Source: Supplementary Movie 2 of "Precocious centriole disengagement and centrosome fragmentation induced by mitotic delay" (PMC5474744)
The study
The authors hold human RPE1 cells (hTERT-immortalised retinal-pigmented epithelial cells) in prometaphase for defined times, release them, and test what the length of the delay does to centrosomes and centrioles.

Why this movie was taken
It belongs to a set comparing centriole behaviour after a brief (1 h) or extended (8 h) mitotic delay. Cells expressing eGFP-centrin-2, which marks centrioles, were synchronised in G2, then arrested in prometaphase with monastrol, an Eg5 inhibitor. Monastrol was washed out just before imaging so that a bipolar spindle could assemble. From the text and file order this should be the 8 h cell in the middle row of Fig. 2b; the caption itself does not give the delay. Single panel, greyscale, one cell, eGFP channel only. Confocal z-stacks were taken every minute and shown as maximum intensity projections. The printed clock (min:s) runs from 03:00 to 38:00; imaging began about 3 min after washout. No scale bar is visible in the frames supplied.

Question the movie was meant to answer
After release from monastrol, how do the centrioles move, and how does their spacing relative to one another change with time, if at all?

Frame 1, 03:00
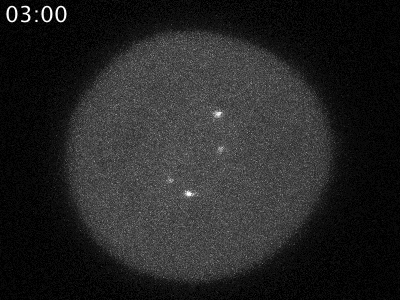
A mitotic human cell normally carries two centrosomes, one per spindle pole, each with a mother centriole and the daughter built beside it in S phase. The pair stays engaged, tightly and roughly at right angles, embedded in pericentriolar material. Plk1 and separase, with remodelling of that material, normally release it around mitotic exit, which licenses the next duplication. Eg5, a kinesin that slides antiparallel microtubules apart, pushes the centrosomes to opposite poles; blocking it with monastrol leaves a monopolar spindle and keeps the checkpoint on, so Plk1 stays active for hours while most separase is held inhibited. The experiment asks whether such a delay loosens centrioles, and how they behave once Eg5 recovers.

The cell is still rounded and undivided, as expected in prometaphase. eGFP-centrin-2 resolves four foci, two bright and two dim, over a diffuse soluble pool. Each bright focus has a dim partner, probably mother and daughter, since younger centrioles often carry less centrin. Partners lie about a tenth of a cell diameter apart, probably a micron or more and too far for engaged centrioles, so both pairs appear disengaged before anaphase. The bright foci are about a third of a diameter apart, so pole separation may have begun. Brightness alone cannot prove centriole age.

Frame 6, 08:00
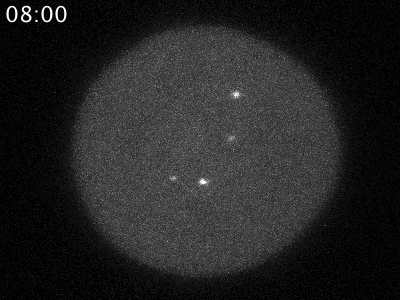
Eg5 is probably regaining activity and starting to slide the poles apart, but the centrioles within each pair separate as well. The eGFP-centrin-2 foci of one pair widen from roughly 13% to 17% of the cell diameter, mostly by 06:00, then hold. The other pair goes more gradually from about 8.5% to 11%. Both gaps grow by a quarter to a third, while the pair midpoints part by only about a seventh, from 26% to 29%. Allowing for cell drift, the bright centriole of the wider pair travels outward and its dim partner moves much less. In the narrower pair the bright centriole slips inward while the dim one moves slightly outward.

The partners therefore do not move as rigid units, which strengthens the case for disengagement in a cell that is still round and undivided. The inward slip also means that outward pole sliding alone cannot explain both gaps. Perhaps microtubules pull partners out of weakened pericentriolar material, as proposed for cells arrested with another Eg5 inhibitor, where depolymerising microtubules keeps centrioles together (PMC4583256), or each centriole organises its own microtubules; neither is labelled. Because the projection hides depth, tilting could contribute, though both differently oriented pairs widen.

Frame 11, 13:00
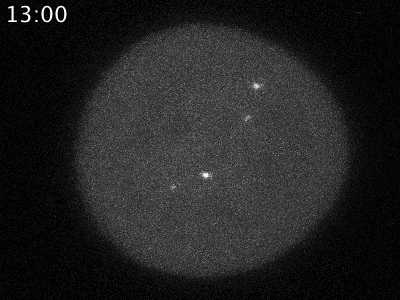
The two centrosomes are now moving apart, as expected if washout lets Eg5 slide antiparallel microtubules and build a bipolar spindle. The midpoints of the two centriole pairs separate from about 30% to 38% of the cell diameter, while the cell stays round and undivided.

Within the pairs, the centrioles respond differently. The wider pair closes from about 17% to 13%, with a small drop by 09:00 and a larger one between 11:00 and 12:00, because its dim centriole moves outward faster than its bright partner. The other pair dips briefly, then widens slightly to about 13% and turns closer to the line between the pairs.

The earlier widening was therefore not one-way in both pairs. Perhaps remaining pericentriolar material or shared spindle microtubules draw a lagging centriole toward its pole; tilting in depth could also shorten the projected gap. Even so, the partners remain too far apart for engaged centrioles, so closer spacing does not mean re-engagement.

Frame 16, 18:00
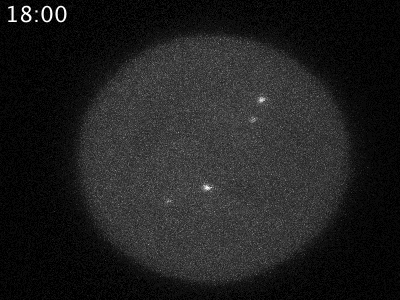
The two poles keep separating, more slowly than before, while the centrioles within them reorganise in opposite ways. The pair midpoints go from about 38% to 41% of the cell diameter, while the bright foci stay almost equally far apart. Relative to the cell outline, the gain comes from the originally narrower pair: both of its centrioles move outward, whereas the midpoint of the other pair hardly moves.

In the originally wider pair the dim centriole lies on the inner side. It moves poleward while its bright partner slips back inward by about the same amount, so the two meet from both sides. Their spacing falls from about 12% to 8%, mainly at 14:00–15:00 and 17:00–18:00. In the other pair the dim centriole lies on the outer side and outpaces its partner, widening the gap from 13% to over 15%.

Because the two pairs share one cytoplasm, a cell-wide change in cohesion cannot alone explain this; local forces probably dominate. Dynein and NuMA may be gathering one pair into a shared pole, while astral microtubules pull on the other's outer centriole. Unseen tilt could exaggerate either change. Without chromosomes labelled, spindle stage is uncertain, but the cell remains round and undivided.

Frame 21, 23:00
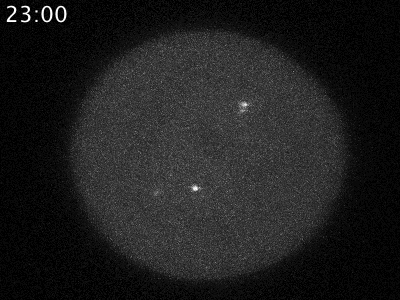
One centrosome is pulling itself back together while the other stays split. In the inner-dim pair, the eGFP-centrin-2 foci close continuously from about 8% to under 3% of the cell diameter. Relative to the cell outline, the bright centriole now does most of the moving, continuing its inward slip toward a dim partner that no longer advances much along the pole axis. At perhaps half a micron, their spacing can no longer distinguish this pair from an engaged one: another released cell of this study, whose pairs stay tight throughout, shows about 2–3.5%. Since engagement normally forms only as a daughter is built, they are more likely gathered than re-engaged, probably by residual pericentriolar material or by dynein and NuMA focusing a shared pole. Tilt in depth could still exaggerate the closeness.

The other pair widens to about 18% by 20:00, then relaxes to about 15%, so its separation fluctuates rather than running away. Pole separation has stalled: pair midpoints peak near 42% at 19:00 and ease back to about 40%, suggesting that outward Eg5 sliding is roughly balanced by inward forces. The cell remains round and undivided, so this closure happens without visible anaphase.

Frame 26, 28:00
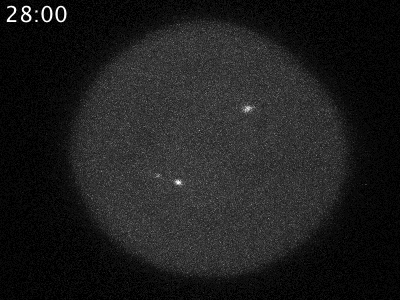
The second centrosome now follows the first, and its split centrioles are drawn back together. Its eGFP-centrin-2 foci hold near 15% of the cell diameter until 24:00, then close steadily to about 8%. Relative to the cell outline, the bright inner centriole does most of the travelling, moving outward toward its dim partner, which mainly shifts sideways. The first pair stays gathered, merging by 26:00 into one unresolved spot, though centrioles stacked in depth would look the same.

Both poles thus converge, but about ten minutes apart. Rather than two opposite fates, this suggests one gathering process with local timing, probably dynein and NuMA focusing spindle microtubules around each pole as the bipolar spindle matures. The second pair is still too widely spaced to be engaged.

Pair midpoints remain about 40% apart while their axis turns roughly 10°, so pole separation is still stalled. The cell stays round, and this closure, too, precedes any visible division.

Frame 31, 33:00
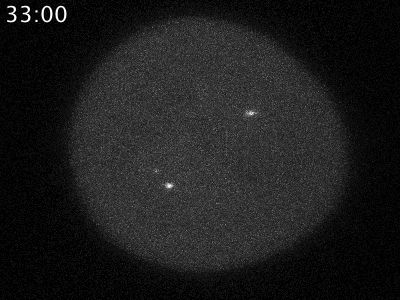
The second centrosome's gathering stalls. Its eGFP-centrin-2 foci approach to about 5% of the cell diameter at 29:00, are back near 7% by 30:00, and stay at roughly 7–7.5%. Meanwhile the pair turns by about 30°, mostly by 30:00, until it lies nearly across the line between the poles. Such swivelling suggests two centrioles held loosely within one pole, probably by spindle microtubules and residual pericentriolar material, rather than locked to each other. The close approach lasts a single time point and coincides with the turn, so an elastic rebound is possible, but a changing tilt in depth could mimic it.

The first pair remains one unresolved, slightly elongated spot, so its partners stay close. The two poles are therefore still unequal, and the idea of one gathering process with different local timing is unproven.

After 31:00 the poles part slightly, from about 38% to 41%, only regaining their earlier plateau. That fits a spindle whose outward and inward forces balance, with no sustained anaphase elongation. The cell outline becomes slightly egg-shaped, but no furrow appears.

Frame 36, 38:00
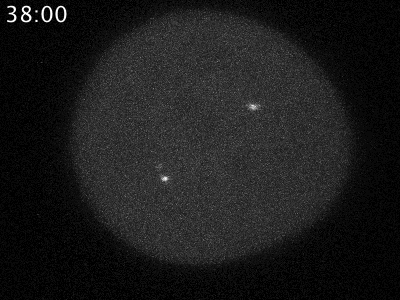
The second centrosome is gathering again, so its stall was probably a pause. Its eGFP-centrin-2 foci hold near 7% of the cell diameter until 35:00, then close to about 5%. Relative to the cell outline, the bright centriole does most of the travelling, and the pair swivels about 25° as it closes. This only regains the earlier minimum, so it could widen again, and tilt could contribute. The first pair stays one unresolved spot.

Pole separation holds near 41–42% in a rounded, unfurrowed cell, consistent with a force-balanced spindle and no visible anaphase.

Across the movie, apparently disengaged partners first widen or fluctuate, then converge at both poles, which favours one gathering process with local timing. Probably dynein and NuMA focus microtubules that carry loosened centrioles together. Proximity here therefore need not mean engagement: by the end one pair cannot be told from an engaged one although it began far apart. One cell cannot show that the delay caused the loosening; that needs the 1 h comparison.

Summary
A human mitotic centrosome holds a mother centriole and its daughter, normally engaged until about mitotic exit. In this round, undivided cell, eGFP-centrin-2 shows both pairs already too far apart for engagement at 03:00, at roughly 13% and 8.5% of the cell diameter. By 08:00 the gaps reach about 17% and 11%. Pole separation, probably driven by recovering Eg5, takes the pair midpoints from about 26% at 03:00 to 38% at 13:00, fastest after 08:00. It then plateaus near 38–42%, suggesting balanced spindle forces.

The first pair closes mainly from 11:00, falls below 3% at 23:00 and is one unresolved spot from 26:00, still carrying the light of both centrioles. The second widens to about 18% at 20:00, closes to 8% by 28:00, touches 5% at 29:00, returns to about 7%, and is back at 5% at 38:00. The pairs thus gather at different times without visible anaphase. Dynein and NuMA, which focus spindle microtubules into poles in mammalian cells (PMC5706958), probably carry the loosened centrioles together, although neither is labelled.

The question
After release, centrioles within each pair move independently and their spacing changes markedly. They first separate further (03:00–08:00), then converge: the first pair between 11:00 and 23:00, the second, after widening further until 20:00, mainly between 24:00 and 28:00, with a partial re-widening before 38:00. Meanwhile the two pairs move apart until about 19:00 and then hold their distance.

For this cell the answer is clear in direction but partial in detail. Projection hides depth, so true distances are uncertain, and the first pair's final spacing is unresolved. The second pair has not fully closed when the movie ends. Proximity does not show re-engagement. In the study's first movie, probably the brief-delay cell, both pairs stay at about 2–3.5% while the poles separate, so the wide gaps here are not a general effect of washout. Elsewhere, eight hours in an Eg5 inhibitor separates most HeLa centriole pairs, and separation also occurs in RPE1 cells; it needs Plk1 but not separase (PMC4583256). That fits loosening by the delay, but single cells cannot establish it.

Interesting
1. The pairs are oriented oppositely: by 13:00 the dim centriole lies inside its bright partner in one pair and outside in the other. Yet in both final closures (18:00–23:00 and 24:00–28:00) the bright centriole does most of the travelling. The dim centriole, if a daughter, may be anchored by its own microtubules; in Cep57-depleted cells, prematurely disengaged daughters do gain that ability (PMC6389942). Orientation and movement are clear; age and attachment are guesses. Test with ninein or CEP164, γ-tubulin and live microtubules.

2. The pairs gather about ten minutes apart despite sharing one cytoplasm. Each pole may differ in pericentriolar material or motor recruitment, perhaps by centrosome age. The delay is clear here, its generality unknown. Test by tracking many cells with pericentrin and NuMA labelled, then by depleting NuMA or acutely inhibiting dynein.

3. The second pair swivels and re-widens at 29:00–30:00, suggesting a loose, perhaps elastic tether rather than rigid engagement. My confidence is low to moderate, since the closest approach lasts one time point and tilt could mimic it. Test with 3D tracking, laser-cutting between partners and brief nocodazole. Following cells into G1 would show whether gathered centrioles separate again and duplicate normally.

